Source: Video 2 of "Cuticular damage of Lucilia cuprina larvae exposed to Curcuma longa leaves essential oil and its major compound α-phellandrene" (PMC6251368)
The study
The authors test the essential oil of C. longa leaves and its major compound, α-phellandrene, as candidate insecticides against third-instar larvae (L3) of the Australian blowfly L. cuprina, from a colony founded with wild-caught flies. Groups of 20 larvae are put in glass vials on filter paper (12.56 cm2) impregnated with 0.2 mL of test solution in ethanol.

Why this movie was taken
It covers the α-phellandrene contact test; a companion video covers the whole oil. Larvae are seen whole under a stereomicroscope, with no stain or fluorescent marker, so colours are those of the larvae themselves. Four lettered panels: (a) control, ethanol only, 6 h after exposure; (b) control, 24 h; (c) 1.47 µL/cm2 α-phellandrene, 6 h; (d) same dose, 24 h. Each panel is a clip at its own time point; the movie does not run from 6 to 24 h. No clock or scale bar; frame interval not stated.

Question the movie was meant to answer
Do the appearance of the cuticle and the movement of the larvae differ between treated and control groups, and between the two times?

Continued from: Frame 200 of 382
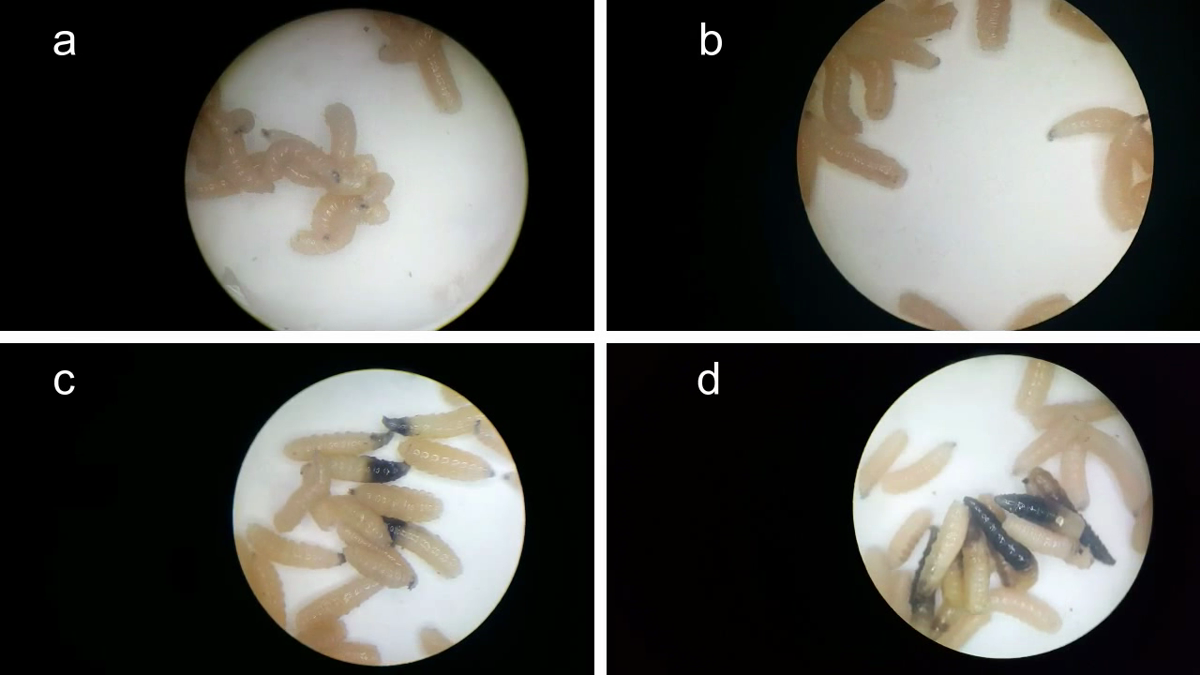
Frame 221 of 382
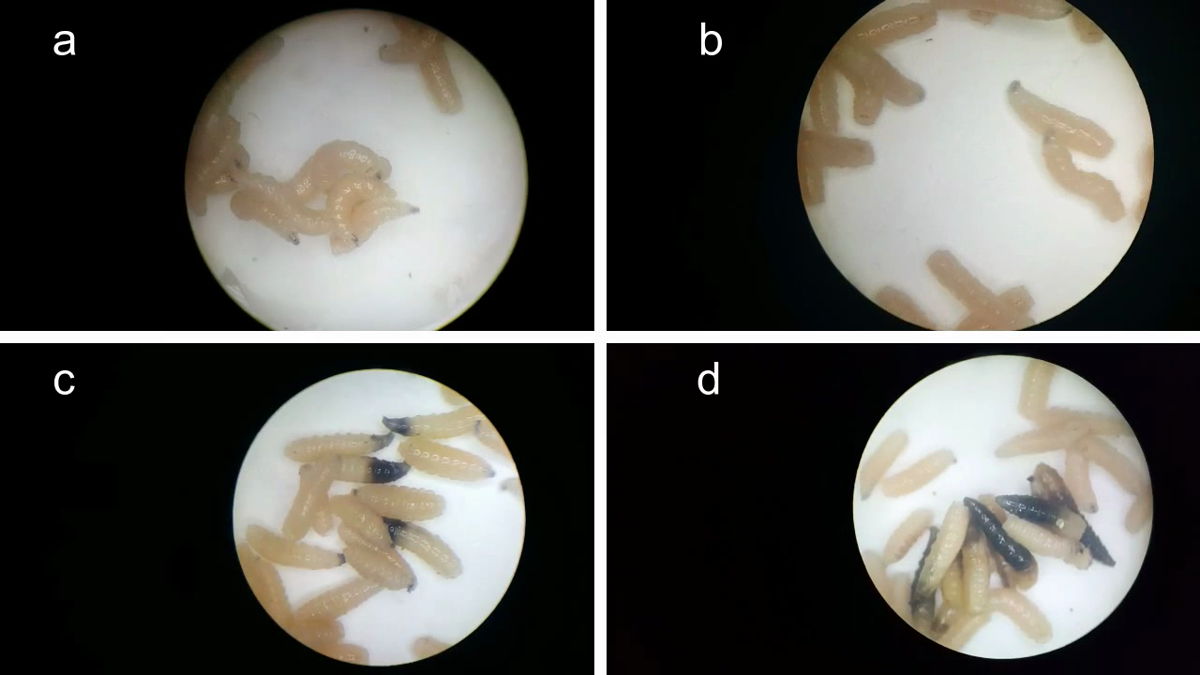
Control larvae are leaving contact and re-entering it by coordinating head reach with rear release. At 24 h, a larva at the edge stretches its tapered head into open space, swings it to a new heading, then brings its rear clear and ends shorter and thicker. Its partner slides its head along that larva's flank and advances with it, so the two stay touching. This looks like contact-following, although both may simply be crawling the same way. Across the field, one larva keeps working into the group as its blunt rear draws in, while another extends its head, hooks it under and shortens. At 6 h, controls coil tightly around one another before a pale, stretched head pushes out, so a tight clump does not mean inactivity.

After treatment, pale larvae still show motor control: at 6 h one shifts beside the immobile animals, and at 24 h upper neighbours slide and turn while one at the margin shortens. Extensively blackened larvae remain still, with no visible pigment spread.

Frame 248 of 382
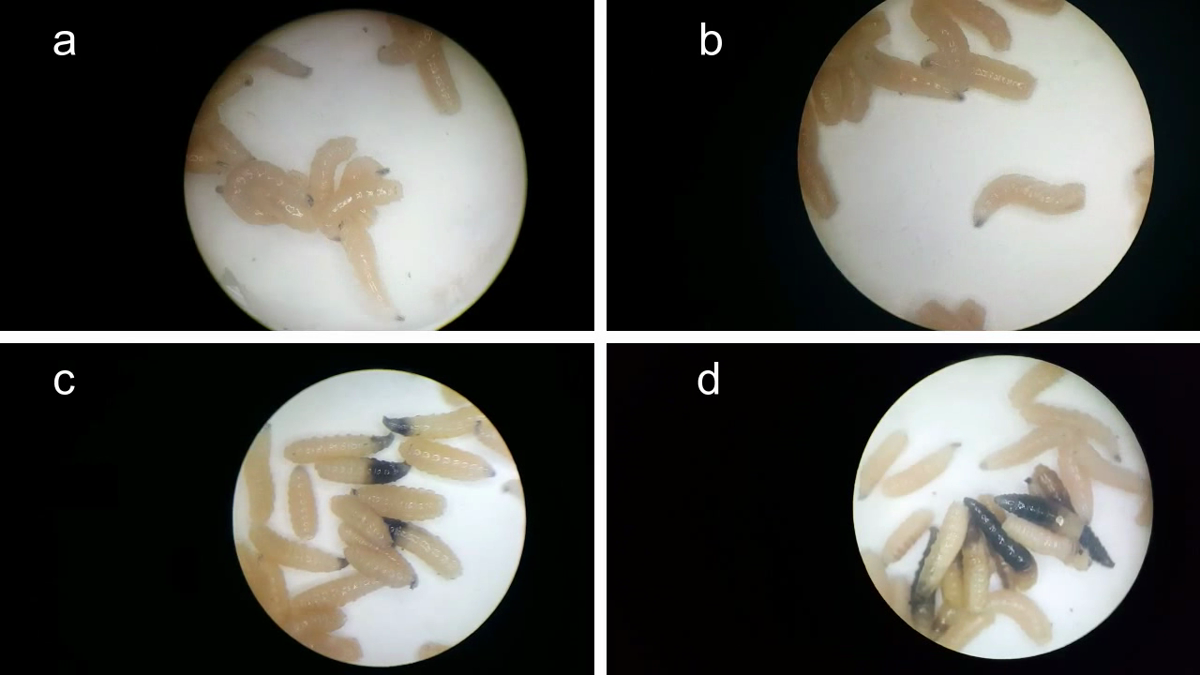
Control larvae are now separating as individuals, which weakens my contact-following reading. At 24 h both members of the pair stretch, but the leader crawls on into the next group while its partner shortens and drops away. The partner then reaches forward, hooks its head to one side, swings it across to the other and contracts into an arch with little net advance. Such a reversal requires muscle on opposite flanks to contract in turn, and resembles the head-casting of other fly larvae, perhaps a search after losing contact. At 6 h the tight coil loosens as one larva extends into a long, thin tube well beyond the clump.

After treatment, a pale larva at 6 h crawls off its neighbours to the margin, exposing a plump, pale larva that then stays put. Full locomotion thus persists beside immobility at the same dose. At 24 h, upper pale larvae stretch out their heads. Extensively blackened larvae remain still, their pigment unchanged.

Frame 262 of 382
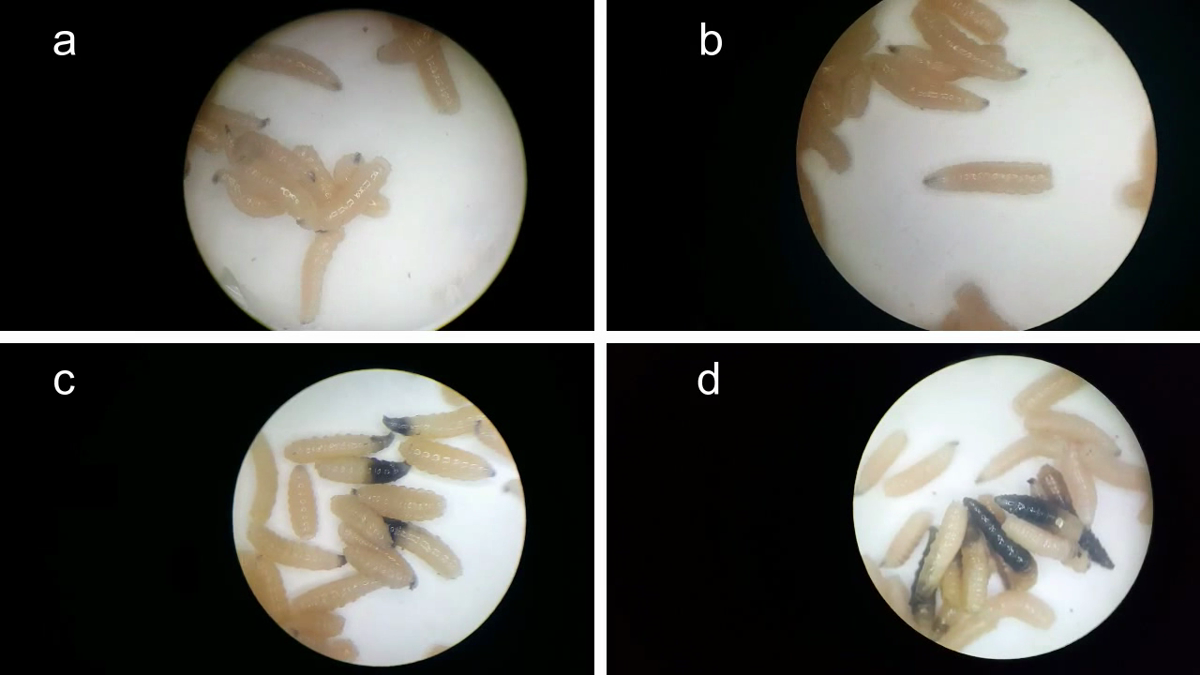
Control larvae turn head-casting into forward progress once a bout of probing ends. At 24 h the isolated larva hooks its head under, stretches it forward, then holds the tip nearly in place while its rear draws up behind. It gains roughly a third of a body length before it tucks its head and straightens again. The held tip fits mouth-hook anchoring, with muscle shortening the body toward the grip, although the hooks themselves cannot be resolved. Casting can therefore recur within crawling, even without a neighbour to touch. At 6 h, the larva reaching out of the clump shortens, swings its head to the other side and extends again while its rear stays in the clump. Another crawls into view nearby.

After treatment, pale larvae at the margins make only small bends and shifts at both times, so motor activity persists weakly there. At 24 h one of them presses its head along the edge of the dark group, where a brown larva and a blackened one are nudged by less than a tenth of a body length without changing shape, as inert bodies would be. The other blackened larvae and the pale ones beside them remain still, and their pigment does not spread.

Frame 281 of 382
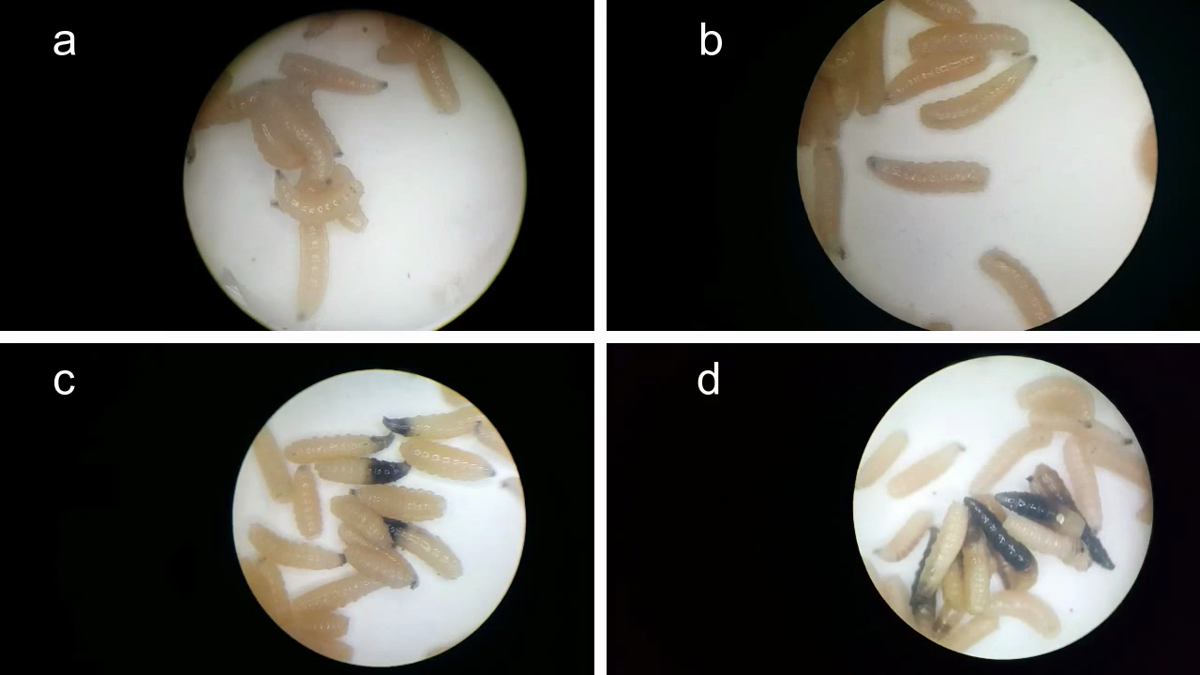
Control larvae are overlapping head-casting with crawling. At 24 h the isolated larva hooks its head to one flank, stretches it forward, then hooks to the same flank again, yet its rear keeps advancing throughout, for nearly half a body length on almost the same heading. A cast therefore need not halt locomotion or set a turn, unlike the pause described for Drosophila larvae (PMC3156121), so the front segments can probably bend on one side while the segments behind continue the contraction cycle. Nearby, one larva separates from its neighbour and stretches out its tapered head. At 6 h, the larva reaching from the clump bends and straightens with its tip nearly fixed, while another arches across its rear and a third advances.

After treatment at 6 h, a pale marginal larva swings its blunt rear inward. The small pale larva beside it tilts a little only once that rear touches it, so it is probably pushed rather than acting itself. At 24 h, upper pale larvae arch and straighten, and one at the lower margin bends further. Extensively blackened larvae stay in the same postures, without visible pigment spread.

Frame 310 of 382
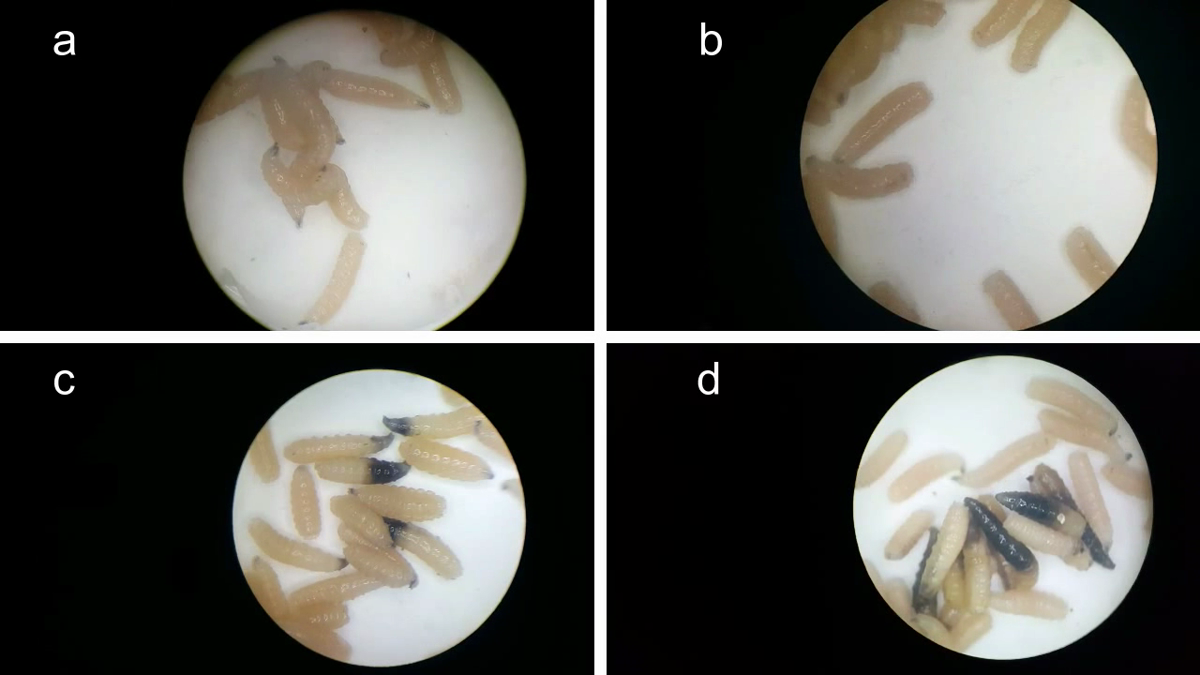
Control larvae are converging on one contact site by directed crawling. At 24 h the isolated larva hooks its head, straightens and works its front over the neighbour ahead, then draws its rear up and ends shorter and bent, still touching. Meanwhile another leaves the upper group, points its tapered head toward the same place and crawls until its tip meets the first larva's front. Two approaches from different headings fit blowfly aggregation, perhaps guided by smell or by avoidance of open, lit space, but chance encounter remains possible. Others crawl away toward the margin, so attraction is not uniform. At 6 h, the larva reaching from the clump finally frees its rear and crawls off, as another uncoils and pushes its head out.

After treatment at 24 h, arched upper larvae straighten side by side and a curved one at the lower margin extends its head, showing that muscle there still reverses its contraction. At 6 h, the marginal larva draws its rear away and the small pale larva eases back almost to its earlier angle, then stays put. Its movement starts and ends with the contact, which supports passive pushing and suggests it cannot, or does not, move itself. Blackened larvae remain in place, their pigment unchanged.

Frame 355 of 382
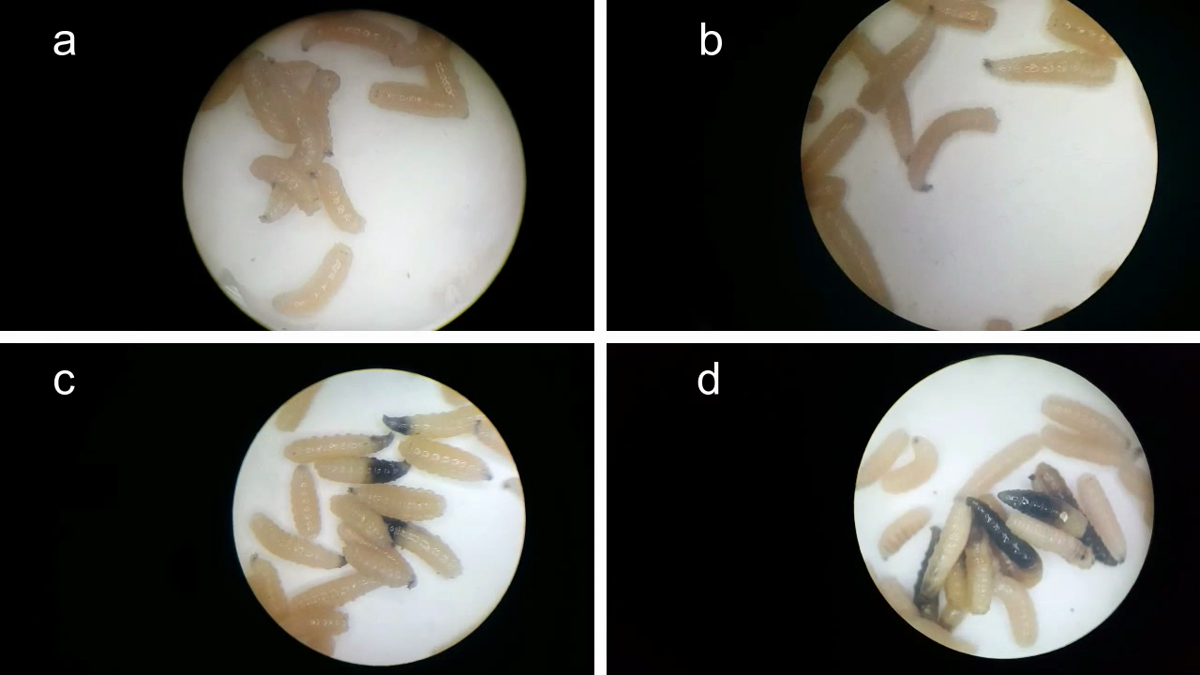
Control larvae are showing that contact is temporary. At 24 h, one larva of the pair that converged keeps drawing its rear in past the contact site and toward the margin, so meeting another animal did not end its crawl. This weakens my reading of the site as an aggregation target. Another larva reaches down from the upper group, hooks its head under beside a neighbour, and repeats this reach and hook three times as the animals fold into a knot. The knot then bursts open: within about three frames a folded larva whips its body out into the open, too fast to stay sharp, and ends curved with its head hooked and a neighbour's narrowed front at its flank. So fast an exit probably means that muscle had built up tension while the body was held, which was released at once. At 6 h, the larva that left the clump lengthens, then shortens into a curve with its rear still near the clump, so muscle contraction is not always turned into travel.

After treatment at 24 h, a pale larva curls into a C and another swings round beside the dark group, confirming coordinated bending. At 6 h, movement is confined to the margin. Blackened larvae and their pale neighbours keep their postures, their pigment unchanged.

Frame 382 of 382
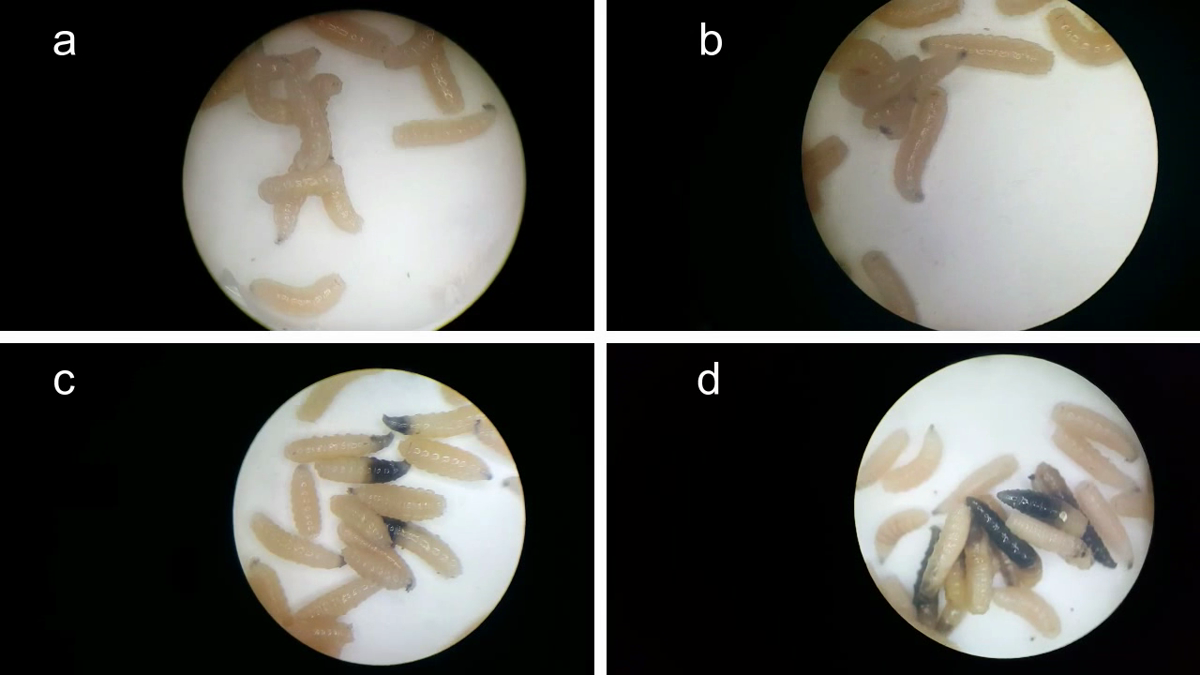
Control larvae still combine steering, gripping and pulling as the clips end. At 24 h, the larva in the open straightens its hooked head and swings its rear into line behind a nearly stationary tip, probably anchored by the mouth hooks. The neighbour at its flank thickens, stretches its narrow head, casts sideways and tucks it, while another crawls in until their group closes up again. At 6 h, one control pulls free of its neighbour head-first, and the one that left the clump swings into a new curve.

After treatment at 24 h, the C-shaped larva uncurls and points its head outward, and pale neighbours stretch or bend; at 6 h, only marginal larvae shift. Blackened larvae never visibly bent or crawled: at 6 h they held position throughout, and at 24 h one at the group's edge, with a brown neighbour, was displaced only slightly where mobile larvae pressed. Their packed pale neighbours kept their poses, and no pigment spread. Treatment therefore goes with cuticle darkening and lost movement in some larvae, with others still mobile at 24 h. More extensive blackening at 24 h suggests progression, but these clips cannot follow individuals or distinguish paralysis from death.

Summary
A blowfly larva crawls by contracting segmental muscle against pressurised haemolymph inside a flexible cuticle. Control larvae kept this system working in both clips. At 6 h they coiled, loosened and left their clump (frames 1–382). At 24 h they probed in crossed pairs (frame 77), redirected after contact (around frame 159), combined head-casting with crawling (frames 248–281), met and parted again (frames 310–355), and one whipped out of a knot within about three frames (frames 350–352). Their cuticle stayed pale.

After α-phellandrene, larvae at 6 h included several blackened at the head end, and most movement came from pale animals at the margins. At 24 h some larvae were dark along most of the body and others brown; these and the pale larvae packed among them showed no movement of their own, while other pale larvae bent, reached and crawled to the last frame. The blackening is probably melanin from injured tissue. It did not visibly spread within either clip, and on the half-blackened larva at 6 h its area stayed constant to within a few percent, so it had either finished or was too slow to see. Frame interval is unstated, so durations within clips are unknown.

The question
The movie answers partly. Treated and control larvae clearly differ: blackened cuticle appears only after treatment (frame 1), and blackened larvae plus some pale ones hold their poses while controls rearrange. Of the area covered by larvae at the start, 57% at 6 h and 44% at 24 h stayed covered throughout in treated groups, against 12% and 1% in controls, though crowding affects this and the clips may not share one time scale. Between times, controls look healthy at both; blackening covers more of some treated bodies at 24 h than at 6 h. Movement does not simply decline, because several pale larvae move at 24 h, arguably more than at 6 h (frames 77, 355 and 382). Progressive darkening and reduced movement are reported for another blowfly, Cochliomyia macellaria, at the same dose (PMC6657013). Here progression is uncertain: the clips cannot be linked by individual, show only part of each group, and cannot separate paralysis from death. The companion oil video shows these same control clips, so it is not an independent control.

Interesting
First, blackening at 6 h starts from the tapered head end, with a fairly sharp edge in some larvae and a pale blunt rear (frame 1); one black larva at 24 h is also pale only at the rear. This could mark entry through the mouth or the front of the body, or a regional difference in phenoloxidase; it argues against the rear spiracles as the only route. I am confident of the pattern, not the cause. Apply compound to the head or the rear alone, and section for melanin, with and without a phenoloxidase inhibitor.

Second, some plump, pale larvae never visibly move (frames 1–382); at 6 h several stay within about 2% of a body length. Neuromuscular failure may precede or be independent of pigment; confidence is moderate, since resting is possible. Contact from mobile larvae is an accidental touch test: a small pale larva at 6 h tilts only while a neighbour's rear presses it (frames 274–286), and a brown larva at 24 h rocks without bending under a neighbour's head (around frame 146). Touch them deliberately, record muscle potentials, and follow individuals for recovery and later darkening.

Third, at 24 h immobile dark larvae lie together while mobile larvae occupy the surroundings (frames 77–382). Survivors may have crawled away, toxicity may be higher within clumps, or handling may have grouped them; confidence in any one is low. Track marked larvae from exposure, compare single and grouped housing, and measure α-phellandrene per larva.

